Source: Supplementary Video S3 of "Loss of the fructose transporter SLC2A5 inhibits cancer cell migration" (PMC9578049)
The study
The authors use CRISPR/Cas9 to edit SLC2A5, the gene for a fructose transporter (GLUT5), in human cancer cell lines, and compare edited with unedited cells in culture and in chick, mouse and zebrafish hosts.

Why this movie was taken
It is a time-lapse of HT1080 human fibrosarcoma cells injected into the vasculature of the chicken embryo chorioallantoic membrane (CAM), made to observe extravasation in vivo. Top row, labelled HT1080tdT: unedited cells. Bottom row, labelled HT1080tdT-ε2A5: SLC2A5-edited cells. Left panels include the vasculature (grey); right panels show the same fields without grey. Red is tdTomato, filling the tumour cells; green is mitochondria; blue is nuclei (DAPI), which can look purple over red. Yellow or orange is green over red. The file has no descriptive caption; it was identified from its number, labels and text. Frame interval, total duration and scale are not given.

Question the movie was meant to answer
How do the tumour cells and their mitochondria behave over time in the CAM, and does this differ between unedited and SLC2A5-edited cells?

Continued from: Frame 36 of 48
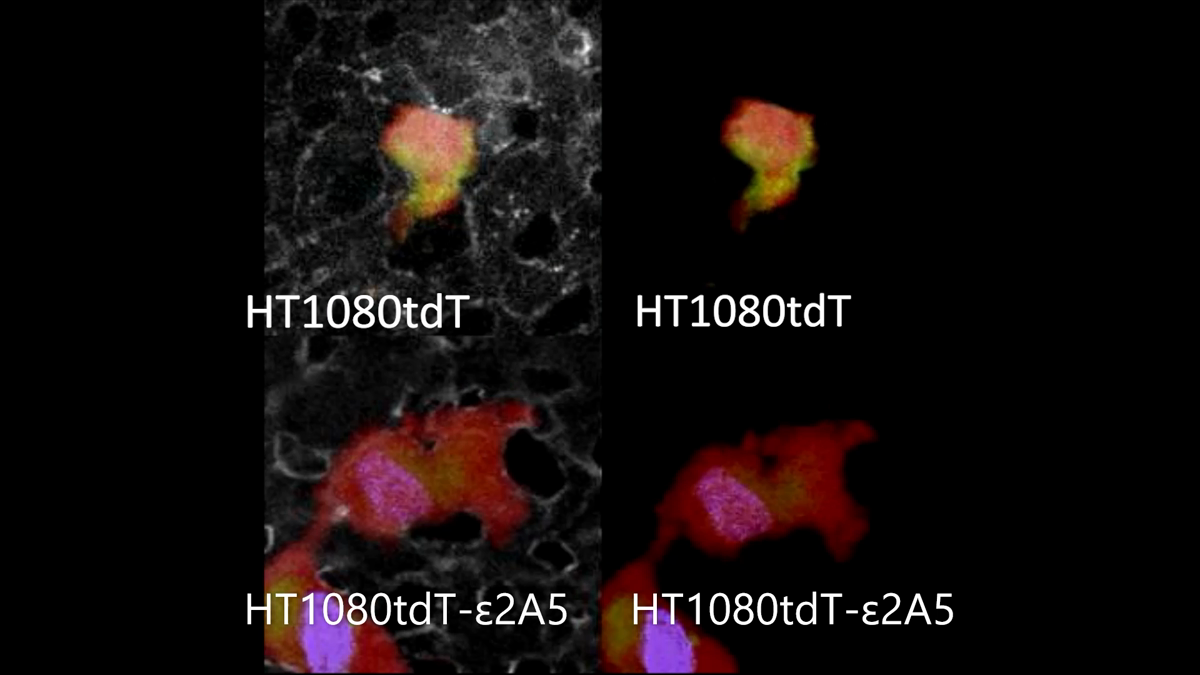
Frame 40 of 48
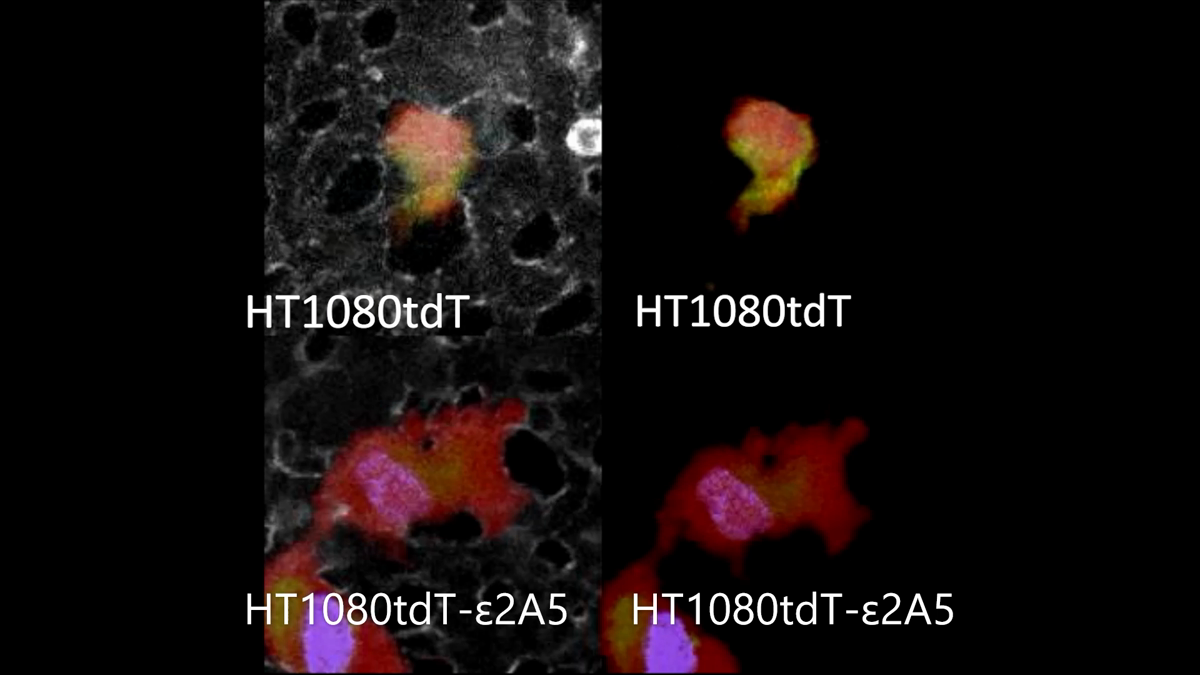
The edited cell switches from a hooked arm to several small, rounded buds, so it is again reworking its edges without moving its body. The arm over the large gap has shortened to a knob, similar buds line the upper edge, and a narrow lobe has pushed out beyond the nucleus. Rounded ends could be blebs, where cortical contraction drives cytoplasm outward, though small actin-rich lobes would look similar. Cytoplasm has closed the cleft and again encircles the small hole, as expected if the cell repeatedly wraps and unwraps a fixed pillar. The mitochondrial pool stays beside the nucleus, outside the buds.

The unedited cell shifts more of its content into the arm. The arm broadens until it holds about a sixth of the cell's tdTomato, and mitochondria run along it in proportion, while the body narrows and loses the pointed corner it has had since the start. This could be cytoplasm squeezed past the bend into the arm, though the tip itself barely advances. Gap rims throughout the field are clearer, so focus has shifted; the rim is again interrupted under the arm, supporting stable contact but not proving crossing. A bright, ring-like body nearby is probably another host cell.

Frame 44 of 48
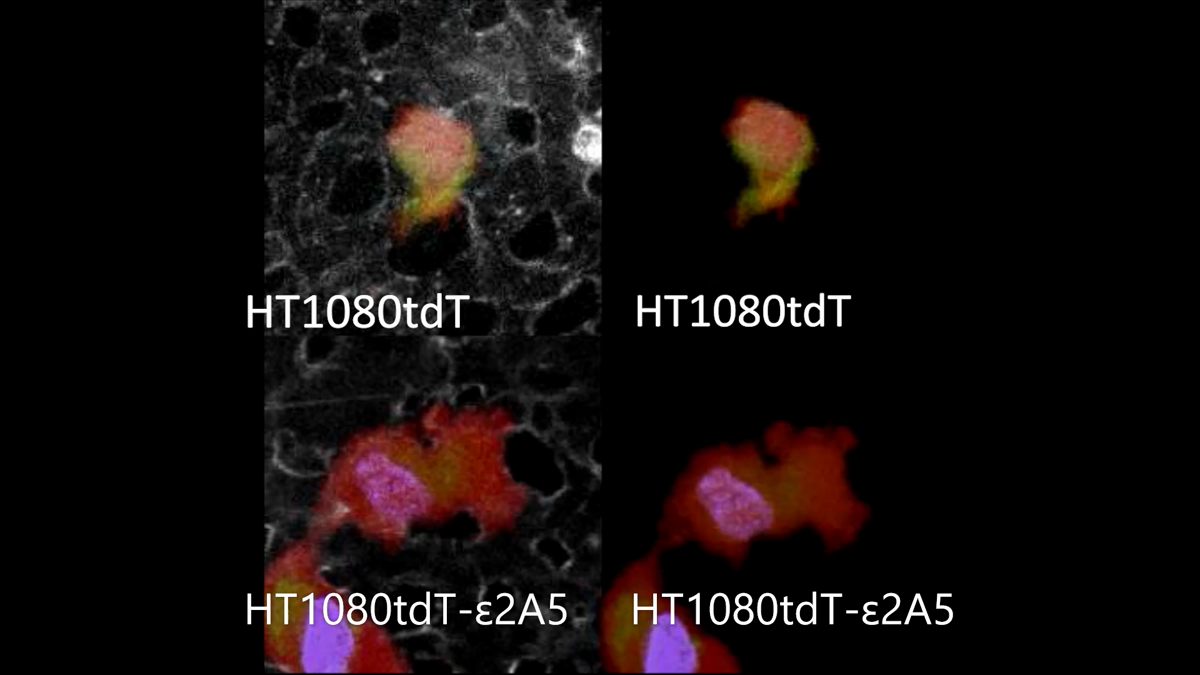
The edited cell unwraps the small pillar again: cytoplasm along the upper edge has parted into a cleft reaching the small hole, with a rounded lobe on its far side. This second reopening at the same spot strengthens the idea of a fixed obstacle. The knob over the large gap has flattened while the opposite lobe has broadened, so local actin growth and cortical contraction probably still trade off without moving the body. Mitochondria have not spread into the arms: a wider tint appears only in the view without vasculature, while the same cell seen with its vessels keeps a compact pool, so the tint comes from how that image was made. The nucleus is smooth and has turned about 30 degrees since the start, while the neighbour's has turned a similar amount the other way, with the bridge between the cells still in place.

The unedited cell keeps its hooked shape and its contact with the gap. Its arm tip has shortened slightly, but a second, short tdTomato-filled spur now points into the gap from the arm's far edge, so probing continues without evident crossing. The bright ring-like body has stayed nearby, as has the rounded body that arrived earlier at the edge of the field, suggesting host cells that have stalled or adhered rather than passed by.

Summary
Tumour cells lodged in the CAM capillary bed must deform around tissue pillars and push between endothelial cells to leave. No time scale is given, so times are frame numbers; the film holds eleven separate images for four or five frames each, so brief protrusions are sampled only once. The unedited HT1080 cell stayed wedged, its nucleus at one end and its mitochondria concentrated at the other and in an arm overlapping a dark gap, probably a tissue pillar. The arm was static to frame 23, advanced about a tenth of a cell length at 27, then broadened and hooked: its share of the cell's tdTomato rose from about a tenth to a sixth (23 to 40), with mitochondria in proportion. The edited cell kept its body in place while reworking its edges: a knob at the large gap (14), broad spreading (23), a long process (27) lost by 31, a hooked arm (36), buds (40) and a reopened cleft (44). Its nucleus turned about 30 degrees, mostly between 19 and 36, and its neighbour's turned the opposite way. Local actin-driven extension and cortical contraction probably compete at its edges, with pillars restricting where cytoplasm can go. No cell visibly extravasated.

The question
The movie answers this partly. Mitochondria in the unedited cell are dense and fill its arm as the arm grows (1, 27, 40). In the edited cell they form a weak, diffuse pool that creeps toward one arm's base by 36 but stays out of the protrusions, including the long process at 27; the wider tint at 44 is absent from the view with vessels and is not evidence of spread. All labels dim over the movie, so falling mitochondrial brightness is not loss of mitochondria. The edited cell changes outline more, whereas the unedited arm's gain is smaller but kept; neither body travels. The movie cannot attribute these differences to SLC2A5: it follows one unedited cell and mainly one edited cell, with different labelling strength and perhaps focus or time since lodging. In the study's culture movie, edited cells have extensive, well-resolved mitochondrial networks reaching far from the nucleus, so the diffuse pool here is not a fixed trait of edited cells. Extravasation is unsettled, because overlap with a gap does not prove crossing.

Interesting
1. Edited-cell protrusions form and collapse without obvious mitochondrial entry (27, 31), while the unedited arm grows with its mitochondria. Glycolytic enzymes localise to projections of migrating endothelial cells, and mitochondria can also move to leading edges (PMC7667250), so short probes may run on glycolytic or diffusing ATP. The observation is moderately secure, the explanation speculative. Imaging an ATP sensor with mitochondria, while inhibiting glycolysis or respiration, would test it.

2. The edited cell's cleft is an open notch at 10, closed round a small hole by 19, open at 36, closed at 40 and open at 44, suggesting repeated wrapping of a fixed pillar. I am fairly confident of the recurrence, less of its cause. Three-dimensional imaging with endothelial and basement-membrane labels would show whether it is a pillar; actin and myosin reporters would test what drives the cleft.

3. A thin strand joins the edited cell to its neighbour at frame 1, fades by 6 and is gone at 10. The neighbour then extends toward the cell (14 to 23), and a bridge about twice as wide is present from 31 to 44, while the two nuclei turn in opposite senses. The cells might be mechanically coupled through a nanotube, a residual division bridge or simple contact. I am confident of the rotation and of the thicker bridge, but not of the coupling or of continuity between the cells. Thin z-sections, photoactivated cytoplasmic label and laser cutting of the bridge would test continuity and tension.

